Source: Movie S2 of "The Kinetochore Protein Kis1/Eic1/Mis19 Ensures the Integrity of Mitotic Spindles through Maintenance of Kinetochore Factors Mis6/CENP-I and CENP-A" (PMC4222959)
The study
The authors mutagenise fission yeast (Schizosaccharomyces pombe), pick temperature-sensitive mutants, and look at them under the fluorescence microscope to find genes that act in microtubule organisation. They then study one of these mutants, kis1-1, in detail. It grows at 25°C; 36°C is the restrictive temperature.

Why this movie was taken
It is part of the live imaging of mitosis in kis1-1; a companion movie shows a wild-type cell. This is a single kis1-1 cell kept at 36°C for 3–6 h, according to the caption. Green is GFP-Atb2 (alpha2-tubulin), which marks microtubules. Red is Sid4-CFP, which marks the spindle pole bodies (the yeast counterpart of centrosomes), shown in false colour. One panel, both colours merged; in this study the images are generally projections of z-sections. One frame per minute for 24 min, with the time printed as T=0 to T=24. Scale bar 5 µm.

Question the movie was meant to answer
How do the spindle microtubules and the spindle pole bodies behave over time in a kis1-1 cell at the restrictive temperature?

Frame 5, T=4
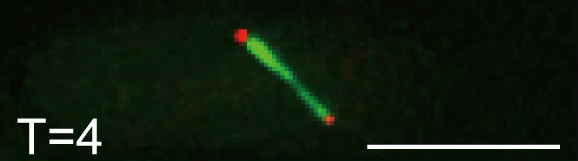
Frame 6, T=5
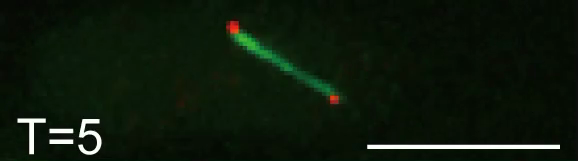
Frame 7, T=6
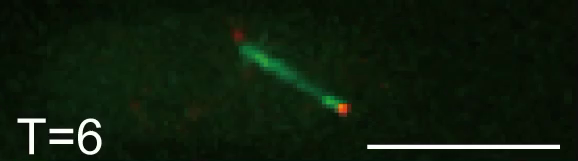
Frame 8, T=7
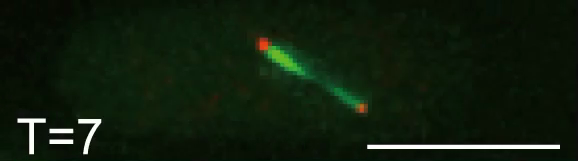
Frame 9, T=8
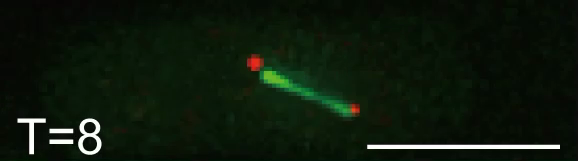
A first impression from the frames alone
The half-spindle seems to exist as a unit about 1 µm long some ten minutes before the break reveals it. Frames: the dense GFP-Atb2 segment beside this SPB is about 1.6 µm long at T=4. It is roughly 0.8-1.2 µm by T=7-10 and stays in that range up to the break. The arm left behind at T=18-21 has about the same length. The thin middle is what disappears. Inference: there may be two microtubule populations, a durable pole-proximal set and a labile interpolar bridge. Most of the retraction of the dense set would then come early (T=4-8), before or alongside the shortening, and rupture would be only the late loss of the bridge. This differs from a spindle that snaps under load. Focus changes and display saturation limit the intensity evidence.

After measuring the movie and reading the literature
Thick spindle end foreshadows the later broken arm
In one mutant yeast cell the spindle keeps a thick end and a thin middle for over ten minutes before it parts, and for the last nine of those minutes the thick end is about as long as the arm left afterwards; whether it is a separate, longer-lived set of microtubules was not tested.

What could not be tested comes first. Whether the thick end and the thin bridge are different microtubule populations needs turnover measurements, and whether the break is a snap needs faster imaging. Neither exists here. Everything below is one cell and one break.

A fission yeast spindle is a microtubule bundle between two poles. Here it is thick beside the pole with brighter Sid4 and thin beyond, until it parts at T=17-19. Measured with one rule before and after the break, the thick end is 1.3-1.85 µm at T=4-8, 1.04 and 1.07 at T=9-10, and 0.96 ± 0.05 at T=11-17; the arm then left averages 0.87 ± 0.15 µm. All 7 frames at T=11-17 lie within 0.2 µm of the arm's mean. The reader's observation holds for this pole, for about nine minutes before the break. At the other pole it does not: 6 of 14 frames show no definable end, and the 3 usable late frames are shorter than the arm (0.61 vs 0.75 µm).

The idea of a unit is only partly supported. Over T=4-17 the thick end follows spindle length (r 0.91; 0.72 with the time trend removed), and profiles align better relative to spindle length. Against this, minute-to-minute changes correlate weakly (r 0.43, p 0.14), and from T=7 or T=9 onward the two alignments are not distinguishable. At T=11-17 spindle length hardly changes, so a fixed late length is neither shown nor excluded. Loss of length coincides with spindle shortening rather than clearly preceding it. The bridge shows no gradual fading.

The display is clipped and the red overlay hides green at the poles, so I rely on lengths; tilt remains a partial concern.

In wild type, 6 of 6 pre-anaphase frames lack a dim middle, but two early-elongation frames show one, with more equal halves. A second kis1-1 cell, Fig S4, has a dense end and dim middle and still elongates, so this architecture alone does not predict collapse.

The source paper already reports the dim midzone and the collapse, using this movie. In wild-type and peg1-104 spindles, bleached halves recover near the pole within seconds, so a lasting thick end need not contain lasting microtubules; kis1-1 was not tested there.

My reading (about 65%) is that most microtubules of the richer pole end short of the middle, and losing the few that cross leaves them as an arm. What is new is small: one thick end followed through one break.

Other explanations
1. Two populations, durable pole set and labile bridge (reader). For: late lengths match at one pole (7 of 7 frames at T=11-17) and both arms remain through T=24. Against: the early segment is not fixed, the bridge also lasts over 10 min without fading, the other pole does not match; half-spindle GFP-Atb2 recovers near the pole within seconds in WT and peg1-104 pre-anaphase spindles (not kis1-1). Needed test, turnover: not possible here. About 0.15.
2. Snap under load. For: bridge lost within 1-2 frames without prior fading. Against: poles do not spring apart (2.29 µm at T=17, 2.10 at T=18, 2.40 at T=19), though this does not exclude it. One-minute frames cannot separate snap from depolymerisation. About 0.3; compatible with the best explanation.
3. Clipping, focus or tilt as the main cause. For: display-clipped projections; tilt would shorten both lengths and could give part of the correlation. Against: robust to threshold; no link to Sid4 brightness; pure tilt should conserve summed green, which falls from about 186,000 (T=4) to about 126,000 (T=11) (clipping and bleaching weaken this). About 0.15.
4. Kinetochore microtubules attached mainly to one pole fill the dense half. Fig 3E shows kinetochores strung along such a spindle, none are marked in this movie. Untested.

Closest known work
Nearest: PMC4222959 (source, opened), same mutant and same movie. Same: dim midzone and collapse. Left as new: in 1 cell, at 1 of 2 poles, the dense-end length followed through the break.
PMC6826280 (opened in part): peg1/CLASP, pre-anaphase spindle collapse; FRAP of half spindles in WT and mutant. Differs: unbundled microtubules, no dense-end length in the passages read.
PMC9018073 (opened in part): anaphase B microtubules stable from pole to midzone with labile distal ends; ase1Δ collapse by loss of overlap. Differs: stage and mutant.
PMC5442317 (opened in part): cut7Δ pkl1Δ with Cls1 depleted, about 15% collapse. Differs: no dense-end length in the passages read.
PMC9378642, PMC4043117: search results only, not opened.

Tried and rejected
- Bridge thinning before the break: no trend.
- Focus as driver, by Sid4 brightness: no correlation.
- Fixed length over T=4-17: relative alignment fits better; over T=7-17 and T=9-17 undecided.
- Correlation as pure time trend: survives detrending (r 0.72), not first differences.
- Match at the other pole: not found.
- Early-only retraction: not robust.
- The right pole at T=4 was missed by the finder and corrected; the left pole at T=6 is faint.
- Green mass before and after the break was not used as proof because of clipping.
- Fig S4 was judged by eye; its pixels are not available to scripts.

